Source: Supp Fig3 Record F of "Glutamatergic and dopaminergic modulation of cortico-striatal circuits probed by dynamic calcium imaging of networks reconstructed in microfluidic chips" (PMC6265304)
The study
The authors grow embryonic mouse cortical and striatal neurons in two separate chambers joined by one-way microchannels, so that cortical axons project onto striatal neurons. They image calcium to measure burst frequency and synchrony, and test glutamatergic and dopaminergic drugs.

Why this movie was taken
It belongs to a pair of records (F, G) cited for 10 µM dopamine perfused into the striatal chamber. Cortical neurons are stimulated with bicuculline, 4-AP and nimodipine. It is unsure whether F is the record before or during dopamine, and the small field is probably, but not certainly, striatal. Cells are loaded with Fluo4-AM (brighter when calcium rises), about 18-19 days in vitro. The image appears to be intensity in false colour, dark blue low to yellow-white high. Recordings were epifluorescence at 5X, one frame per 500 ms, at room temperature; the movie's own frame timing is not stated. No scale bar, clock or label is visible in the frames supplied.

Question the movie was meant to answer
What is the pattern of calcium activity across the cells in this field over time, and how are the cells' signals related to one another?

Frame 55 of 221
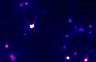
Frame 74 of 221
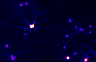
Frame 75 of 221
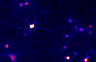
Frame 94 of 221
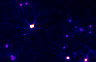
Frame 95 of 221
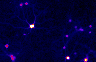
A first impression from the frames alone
One neuron moves from late joiner to first to peak, while its resting calcium and peak grow. Seen: early on (frames 55, 75, 95, 107) this soma barely rises at onset and leaps two to three frames later. At 142, 167 and 183 the lag is about one frame, and at 204 it rises with the others and peaks first. Its resting signal between bursts climbs (dim at 51-54, clearly brighter at 166, 182 and 203), and its peak goes from below its neighbour (frames 13, 38) to display saturation (145, 170). Dendrites of the saturated neuron fade over much of the same period, so uniform bleaching or brightening cannot explain it. Known: striatal projection neurons can show a long delay to first spike, set by slowly inactivating potassium current. Inference: slow depolarisation inactivating this current, or 4-AP or a modulator reaching the cell, would raise resting calcium and shorten the lag together. One cell, and the rise in resting level may simply be residual calcium.

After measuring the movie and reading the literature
One cultured neuron switches from late to prompt
In repeated network bursts, one cultured (probably striatal) neuron made its big calcium jump about a second late in four bursts and then, within two bursts, began jumping almost with its neighbours, but with twelve bursts and one cell this may be ordinary wandering of response timing.

Said first: with 8 measured cells, 12 bursts and any change point allowed, this cell's switch does not pass a family-wise test (p=0.11) [37]. What follows is a real trace, not a proven class of behaviour.

The cells burst together about every nine seconds. The legend places Record F before dopamine, in the connected striatal chamber, at 0.5 s per frame [6]. The false colour was decoded to intensity; there is no drift [8,17].

In 4 of 4 bursts 4-7 the upper-left cell takes a small step with the network, waits, and leaps three frames after onset. In burst 8 it leaps after two, and in 4 of 4 bursts 9-12 after one [27]. Lag relative to its right neighbour falls from 1.9 to 0.1 frames, and unsaturated flank pixels agree [15]. The smooth story is wrong, though. Bursts 1-3 were smaller and mostly less late. The peak stepped up at burst 4, exactly when the cell became later, and promptness came four bursts afterwards [11,15]. The resting level does creep up after correction for decay, partly shared with the right neighbour [36].

The proposed cause is untested and weakly supported. Lag ignores the measured pre-burst level [15]. The corrected floor does track it in bursts 4-12 (rho -0.75), but both simply follow time, and the link falls to -0.28 when time is removed [37]. Short gaps did not shorten lag [15]. In Record G, the only other view of this cell, it is prompt in 6 of 8 bursts and fails in 2 at a higher resting level [17,37]. A minute-scale excitability change remains possible. Dopamine is excluded by the legend.

Other cells do not follow. In 6 of 8 measured cells at least one burst shows a step followed by a larger jump [37]. The lower-left cell BLc loses most of its jump in 3 of 3 last bursts, the one change that passes the family-wise test (p=0.010) [15,37]. The far-right cell drifts later. Its neighbour-of-BLc, BLb, jumps late clearly only in burst 12, after a light rise, so I no longer count it. Four of eight cells show no significant change [37].

In other movies, cells drifting beyond shuffled order appear under both decodings only in B (1 of 4); H and I depend on decoding and G is borderline [37].

I infer that cells near threshold wander in excitability or synaptic drive. Abrupt cell-specific latency changes after bursts are already known in cortical cultures (PMC11555060 [25,33]). The source paper plots only population frequency and synchrony [12,13,28]. What is left as new is the preparation and the one-second scale, in one cell. Fast imaging with patch recording would be needed.

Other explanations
1) Slow depolarisation inactivating a Kv1-type current (reader's reading), about 15%. For: decay-corrected floor and lag are inversely related in bursts 4-12 (rho -0.75, p=0.02). Against: both also follow time (floor v time rho 0.89), and with time removed the link falls to -0.28 (bursts 4-12) or -0.19 (2-12); over bursts 2-12 rho -0.38, p=0.25 [37]. Measured pre-burst level does not predict lag (rho 0.03, bursts 4-12) [15]; baselines of 28.4 and 28.0 go with lags 2.28 and 0.43 [36]; a shorter gap did not shorten lag (rho -0.63, p=0.07, opposite direction) [15]; in G, L fails twice at about 48-50, above any resting level in F [17]. Patch recording and a Kv1 blocker are the needed tests and cannot be run here.
2) Chance excursion picked out of many cells: about 15%; family-wise p=0.11 leaves this open [37].
3) Faster recruitment of everyone by the upstream burst: partial, about 10%; Rn's half-rise also goes 0.7 to 0.1 frames, but L minus Rn still falls 1.9 to 0.1 [15].
4) 4-AP leaking from the cortical chamber: about 5%; would not readily explain BLc failing at the same time.
5) Dopamine: excluded in F by the legend ('before') [6].
6) Sampling phase, clipping, drift, bleaching, light rise: not sufficient; the change is about 2 frames, is relative to other cells, and appears in unsaturated flank pixels before frame 189 [15,17].

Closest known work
Nearest opened: PMC11555060 (passages [25,33]). Cultured cortical neurons: latency of single cells to light changes discontinuously after network bursts, mostly lengthening (26 of 73), rarely shortening (4 of 73). Same: abrupt, cell-specific latency change tied to burst history. Different: millisecond evoked spikes in cortex, against about 1 s delays of calcium jumps inside spontaneous bursts in a corticostriatal chip. Left as new: only the preparation and the one-second scale, in one cell.
PMC4077315 (passages opened [34]): synaptic dynamics add slow single-neuron response fluctuations; same kind, no change of burst rank.
PMC3704672 (opened [26]): burst leaders that consistently fire earlier in cortical cultures, with different leaders giving different patterns; no cell is shown changing rank.
PMC6265304 (source, opened): see above.
PMC3790310 (abstract opening only [31]): duration and autoregenerative corticostriatal responses; a possible substrate.
Delayed first spike from slowly inactivating K current is established knowledge; my searches did not retrieve a paper on it [19,22].

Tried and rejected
Lag set by pre-burst baseline: no correlation [15]. By decay-corrected floor: correlated in bursts 4-12 but not once time is removed [37]. By preceding interval: wrong direction [15]. By peak height: rho -0.04 [27]. Field-wide earlier firing: no, other cells do not follow [37]. Drift in other movies: H p=0.27 by colour-scale decoding, 0.023 by summed colour; I 0.003 and 0.43; B 0.007 and 0.003; G 0.07 [37], so my earlier reading of I as support is withdrawn. L's own trend was not the one that passed in F; the far-right cell's was [37]. Automatic detection used 8 of 16 cells in F and 5 or 6 of 8 in G, and its onsets were hand-cleaned [21,37]. Tail fits with free time constant failed for early bursts through a frame-range error of mine [27]; replaced in [36].

